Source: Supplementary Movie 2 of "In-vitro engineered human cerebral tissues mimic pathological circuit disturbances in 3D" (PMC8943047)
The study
The authors grow 3D neural tissues from human induced pluripotent stem cells in Matrigel, using a method in which dispersed cells reaggregate by themselves. Two tissues can be grown side by side in a PDMS chip whose two chambers are separated by a porous PET membrane (8 µm pores), and calcium activity is then filmed.

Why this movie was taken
It looks at the region of the membrane between two tissues in one chip, at about week 6 of culture. No drug treatment is stated for this movie. The tissues were loaded with Fluo-4 Direct, a calcium dye (shown in grey, brighter when calcium rises; resting cells also show some signal). Single-panel widefield epifluorescence, so out-of-focus light from thick tissue is expected. The membrane, chambers and cell types are not labelled in the frames. One frame every 10 s; the printed clock reads 00:00 to 20:40, which fits minutes:seconds. Scale bar 200 µm.

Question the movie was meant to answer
Does the calcium signal change over time in the cells and processes near the membrane, and if so where and when?

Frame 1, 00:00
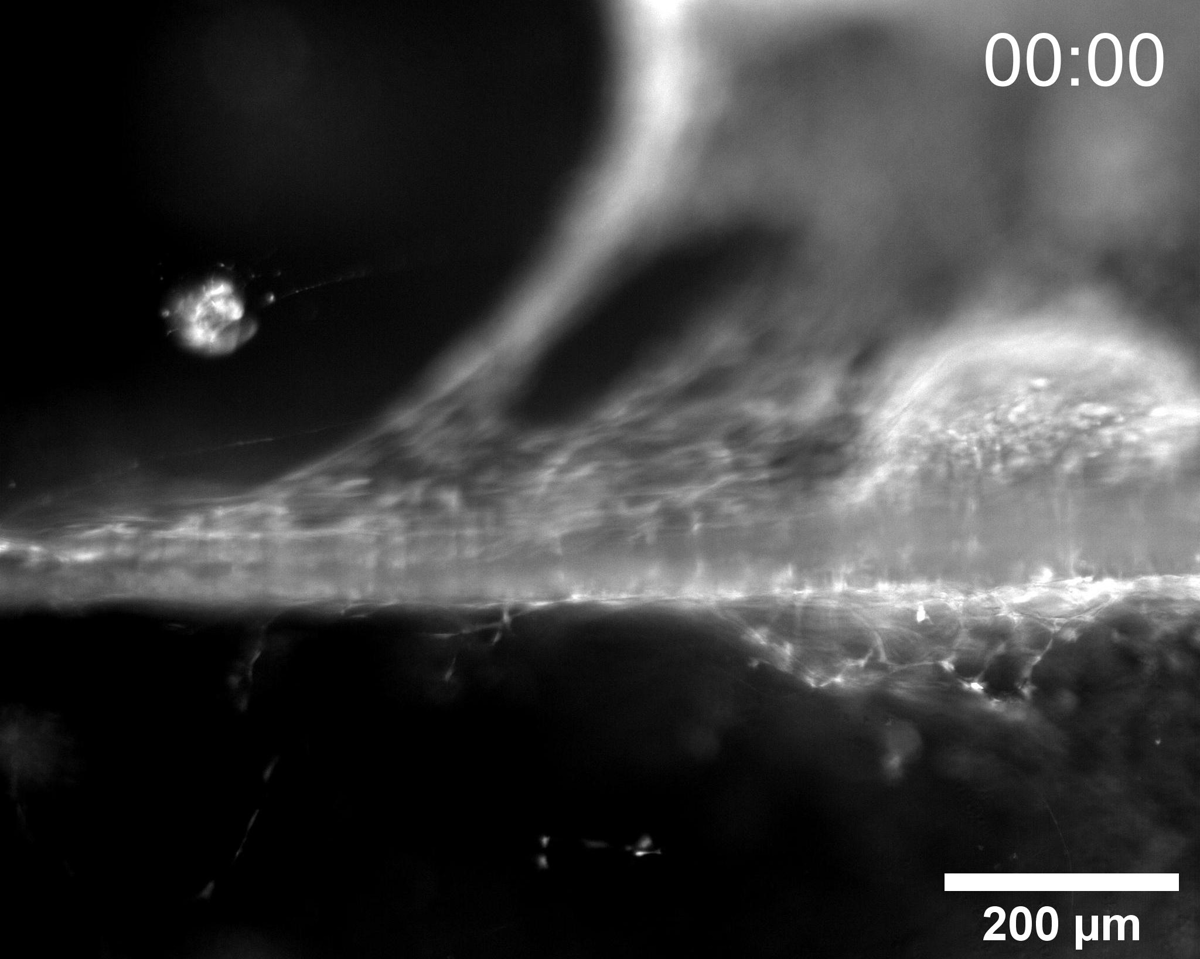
Human iPSC-derived neural cells have reaggregated in Matrigel into tissue that now lies against what is probably the porous membrane, the pale band crossing the field. Tissue at this age usually mixes neurons, progenitors and some glia, but nothing here identifies cell types. The 8 µm pores are wide enough for neurites, and for some squeezing cells, to pass, so the two tissues could connect. Fluo-4 brightens when calcium enters through channels or leaves internal stores. At one frame per 10 s, the movie can reveal slow or sustained calcium rises and their spread, but not single action potentials.

At the start, the tissue above the band is thick and anchored to it by a stout, tapering strand and a mat of aligned fibres, probably bundled neurites and elongated cells under tension around a cell-free gap. A rounded, cell-dense mound sits farther along. On the opposite face, a sparser web of fine processes and small bright bodies spreads into the gel. Short streaks crossing the band could be processes in pores, though light scattered by the pores could look similar. Live cells have retained dye, but brightness also follows tissue thickness and loading, so this frame gives a baseline and cannot show who is active.

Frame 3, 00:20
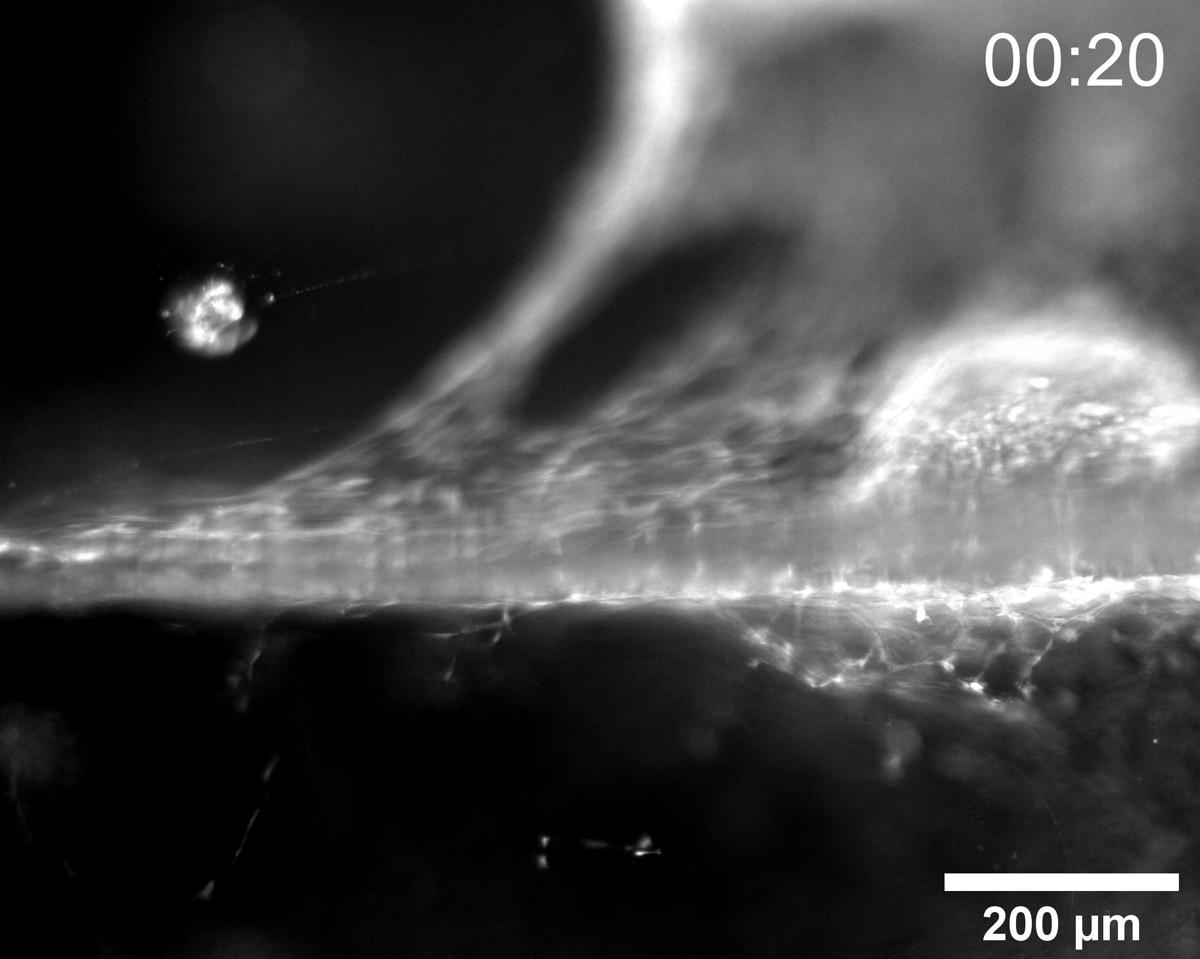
The whole field brightens over these 20 s, on both faces of the membrane: by about 10% in the mound's rim and the far-face web, up to 16% low on the strand, and only about 5% in the blurred tissue behind. A calcium response to the start of illumination could do this, but a rise in every tissue at once, with the gel brightening too, also fits a lamp or focus settling. A single-tissue recording in this study also gains about 7% in its first 10 s, so I would not read the shared rise as network activity.

On top of it, a few cells rise by themselves. A small body in the far-face web and cells on the mound's shoulder brighten well beyond their surroundings, so individual cells are probably already taking up calcium through channels or releasing it from stores. The process joining two isolated bodies in the far gel gains little more than its surroundings. The anatomy holds still, so later changes can be compared place by place. Spikes shorter than the 10 s sampling would be missed.

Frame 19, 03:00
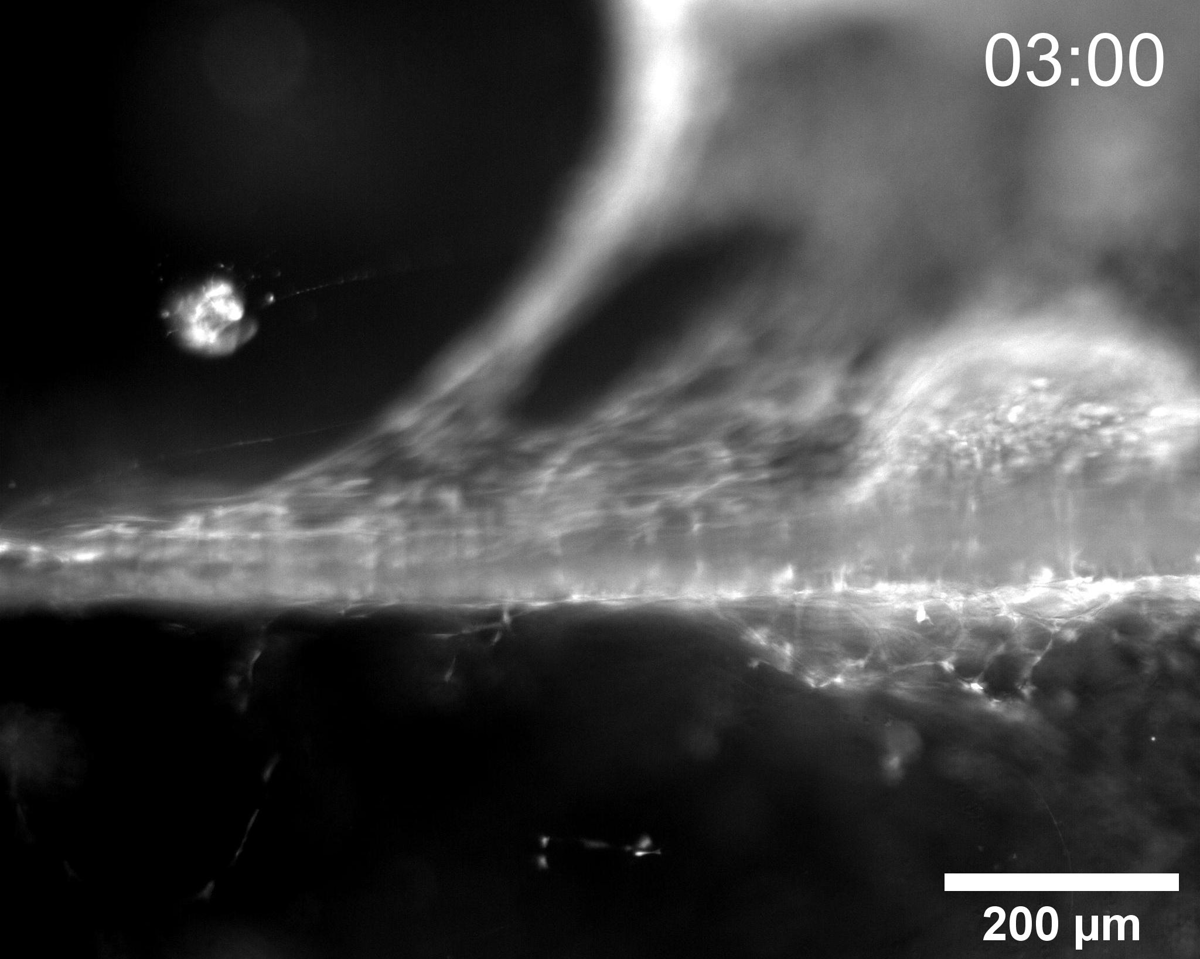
Cells on both faces of the membrane now show separate calcium transients, and several streaks within the band flash too. A spindle-shaped cell with a short process in the far gel rises nearly 80% at about 01:00 and is back by 02:00. A cell at the thin end of the near-face tissue rises at 01:40. In the band, one streak brightens at 00:40, two or more at 02:10, and the strongest at 02:20, about 15% up and fading by 03:00. The strongest lights from the near edge to the far edge within one sample, as calcium entering along a firing neurite in a pore would do at this sampling. But it is about 13 µm wide, broader than an 8 µm pore, and the membrane could spread light from one active cell on its face. No signal can be followed past either edge.

The mound rises as a group, peaks at 00:30 to 00:50, and its rim loses about 8% by 03:00. The start of the rise is shared with the whole field, but the fall is strongest in the mound, which fits many cells clearing calcium by pumping and store refilling. Some bleaching could add to it; the strand meanwhile brightens.

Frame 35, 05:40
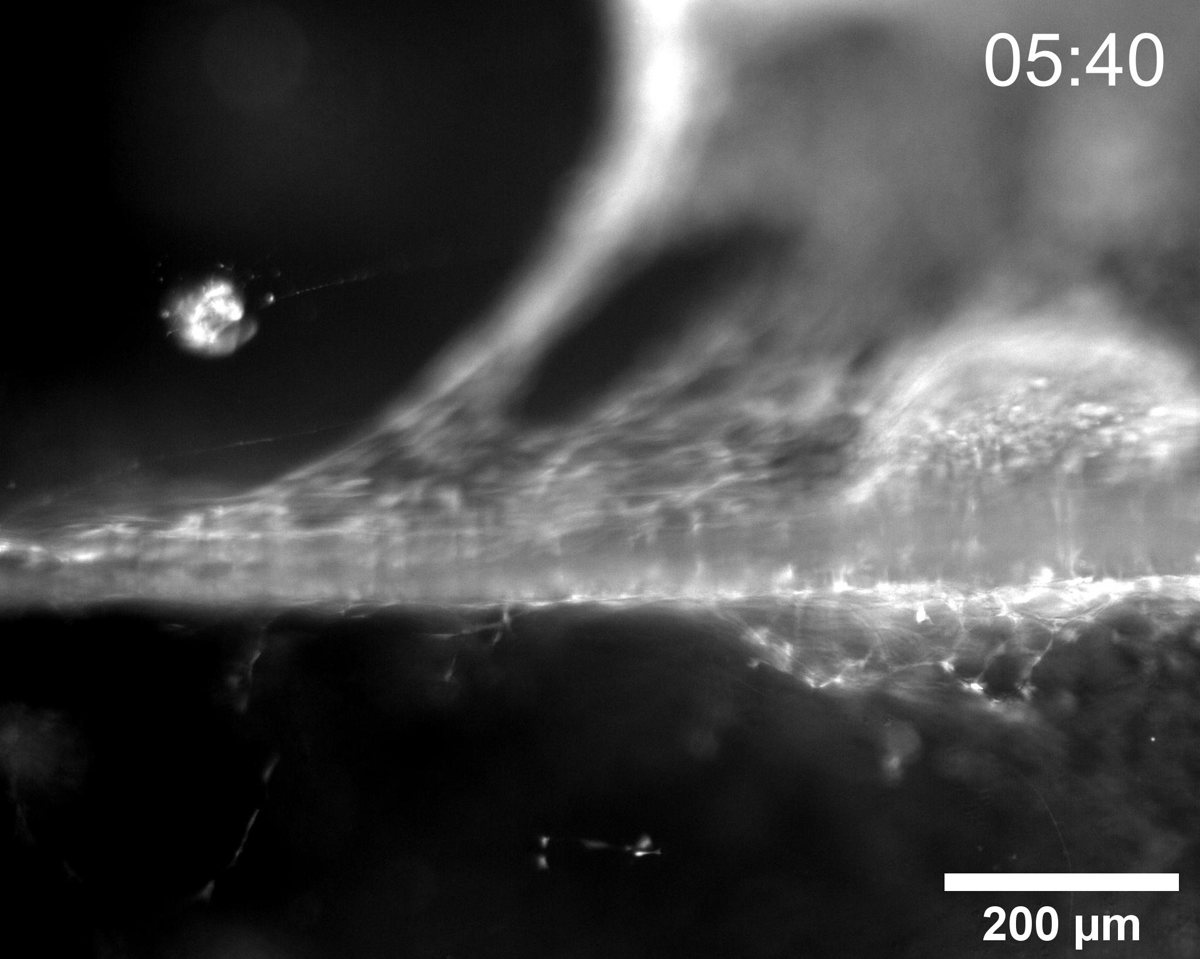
Single cells keep producing calcium transients on both sides of the membrane, at separate times. A body in the far-face web rises about 25% at 03:30. An elongated cell among the near-face fibres rises by 16 to 18% at 03:50 and again at 05:20, and several mound cells rise for half a minute to two minutes. The mound body that is bright at 03:00 has faded by 03:30, as a cell does when pumps and stores clear a brief load. The slower rises would suit glia, progenitors or bursts of neuronal firing, and brightness alone cannot say which.

At 04:40 a streak crossing the band flashes for about one or two samples, in the same place that flashed at 00:40. A return to the same place points to one active process, or one cell whose light the membrane spreads, and not to random flicker. It lights across the band at once, and no cell at either end visibly follows, so transfer between the tissues is not shown.

The mound's rim loses another 3% or so while the strand gains about 6%, so uniform bleaching cannot explain both.

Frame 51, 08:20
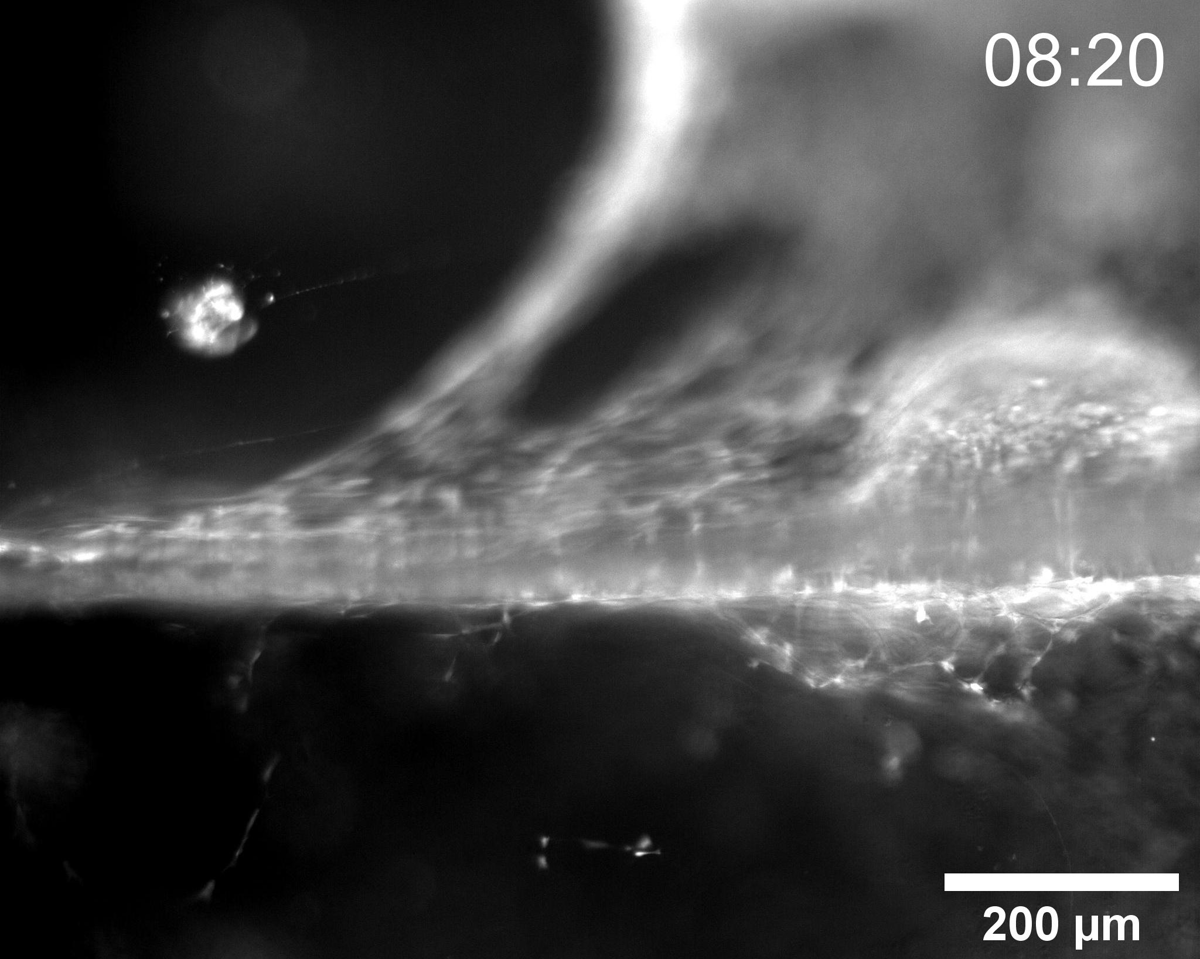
The junction stays active through separate transients in cells and streaks, with no rise that recruits the field. The streak that flashed at 02:20 does so again at 06:00, 3 min 40 s later, reaching about 13% above its level just before and again spanning the band. The spindle-shaped cell in the far gel repeats its rise at 06:50, by nearly 40%, and a short process on the membrane's far edge, about 100 µm away, brightens in the same sample. The two could share a synaptic input or a connecting neurite, but one coincidence at 10 s sampling is weak evidence. A cell on the mound's flank rises about 20% near 07:20, and the cell at the thin end of the near-face tissue rises at 07:40, as it did at 01:40.

Such repeats suggest that a cell clears its calcium, rests for minutes, and then rises again when its channels or stores are triggered. The mound as a whole does not repeat its early rise and stops fading. The strand gains about 7% without any moving front, so its slow brightening looks different from these transients. The tissue keeps its shape around the gap.

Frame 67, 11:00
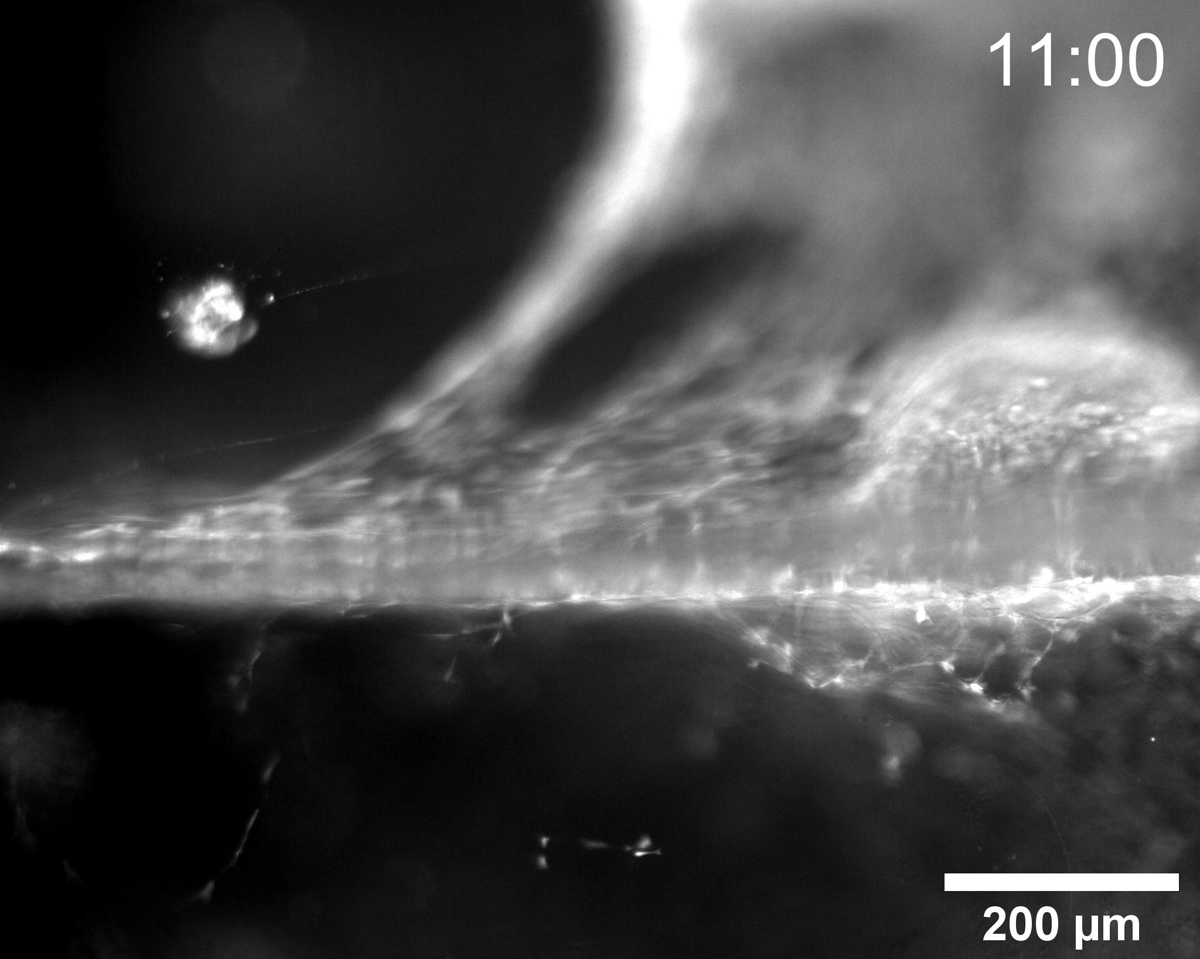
Streaks within the band continue their repeated transients. The one seen at 00:40 and 04:40 flashes a third time at 09:20, and the place that flashed at 02:20 and 06:00 shows a weaker rise at 10:00, so each has returned at intervals of about four minutes. A streak beside the second brightens at 11:00. Each is probably a neurite or small bundle at the membrane with its own slow cycle of calcium entry and recovery. They do not flash together, so no common drive is evident. Single cells rise elsewhere too: one in the far-face web by about 16% at 08:50, and one at the mound's base at about 09:20. No wave crosses between the tissues.

The rounded cell cluster alone in the gel on the near side brightens by only a few percent, slowly, like the gel around it. Its strong signal says little about signalling: its cells may simply hold much dye, or they may be stressed and unable to pump calcium down. Its thin, beaded process could be a neurite with varicosities or one that is degenerating, and without a viability marker these cannot be separated.

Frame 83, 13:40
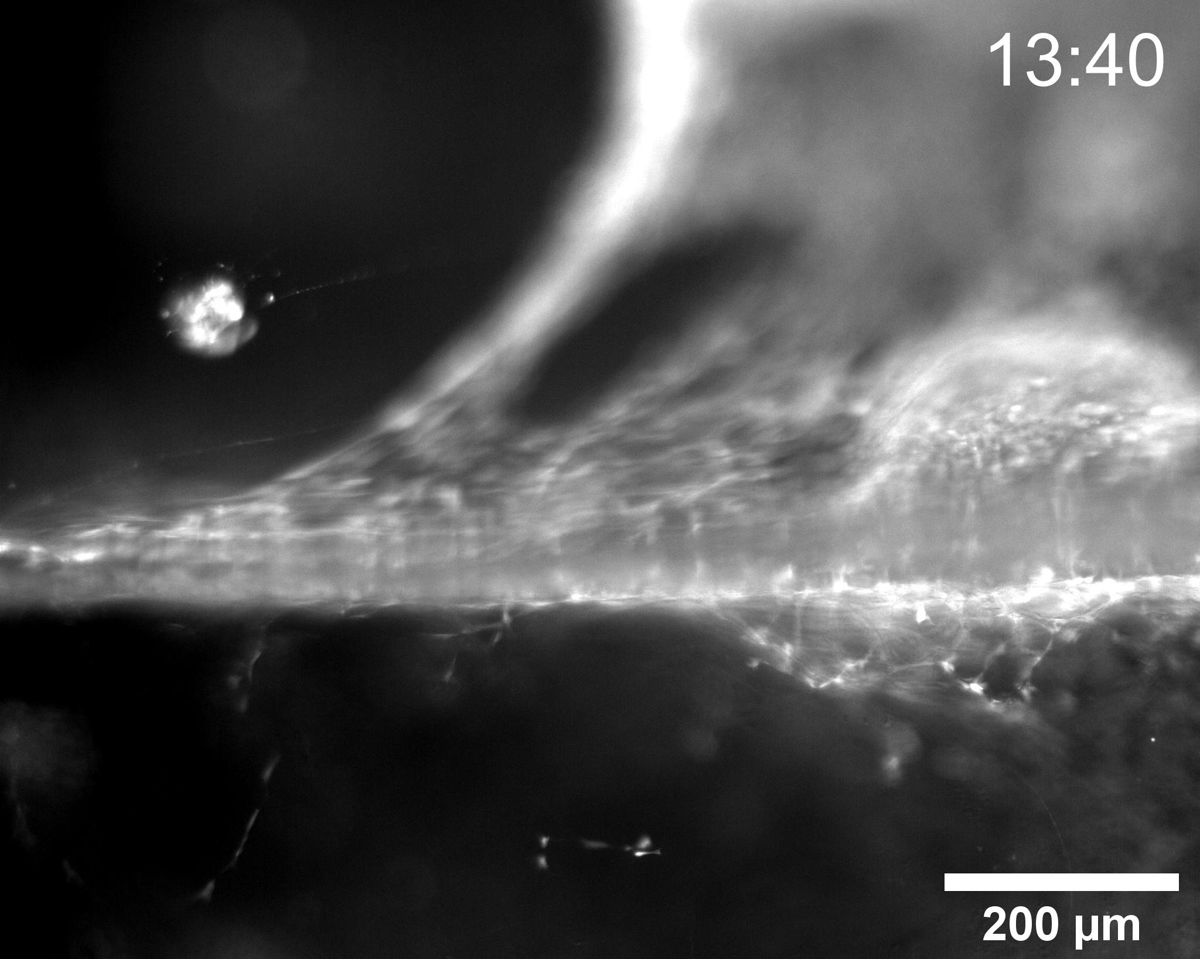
Activity stays local and out of step. A cell on the mound's lower flank rises about 25% at 11:10, in the same place that rose at 01:20 and 05:30. Bodies in the far-face web rise about 20% at 11:20 and 15% at 13:30. The band streak that was bright at 11:00 fades and flashes again at 12:20. These rises last from about 20 s to a minute. Neighbours mostly do not follow, and nothing travels along the strand, which only brightens smoothly by about 5%.

Sparse linking between cells is one possible reason. In whole human cerebral organoids recorded at 76 to 104 days, almost all calcium transients were asynchronous, while synchrony was seen after cells had been dissociated and regrown as networks (PMC6739638). Slow sampling would also hide any coordination faster than 10 s. Not every slow transient must be neuronal: in brain slices Fluo-4 AM loads glia preferentially (PMC11727817), and in one rat brain nucleus the dye itself induced calcium spikes (PMC2835761). The smooth rise of strand and gel together suggests dye still entering cells or collecting in the gel, though a slow calcium rise within the strand remains possible.

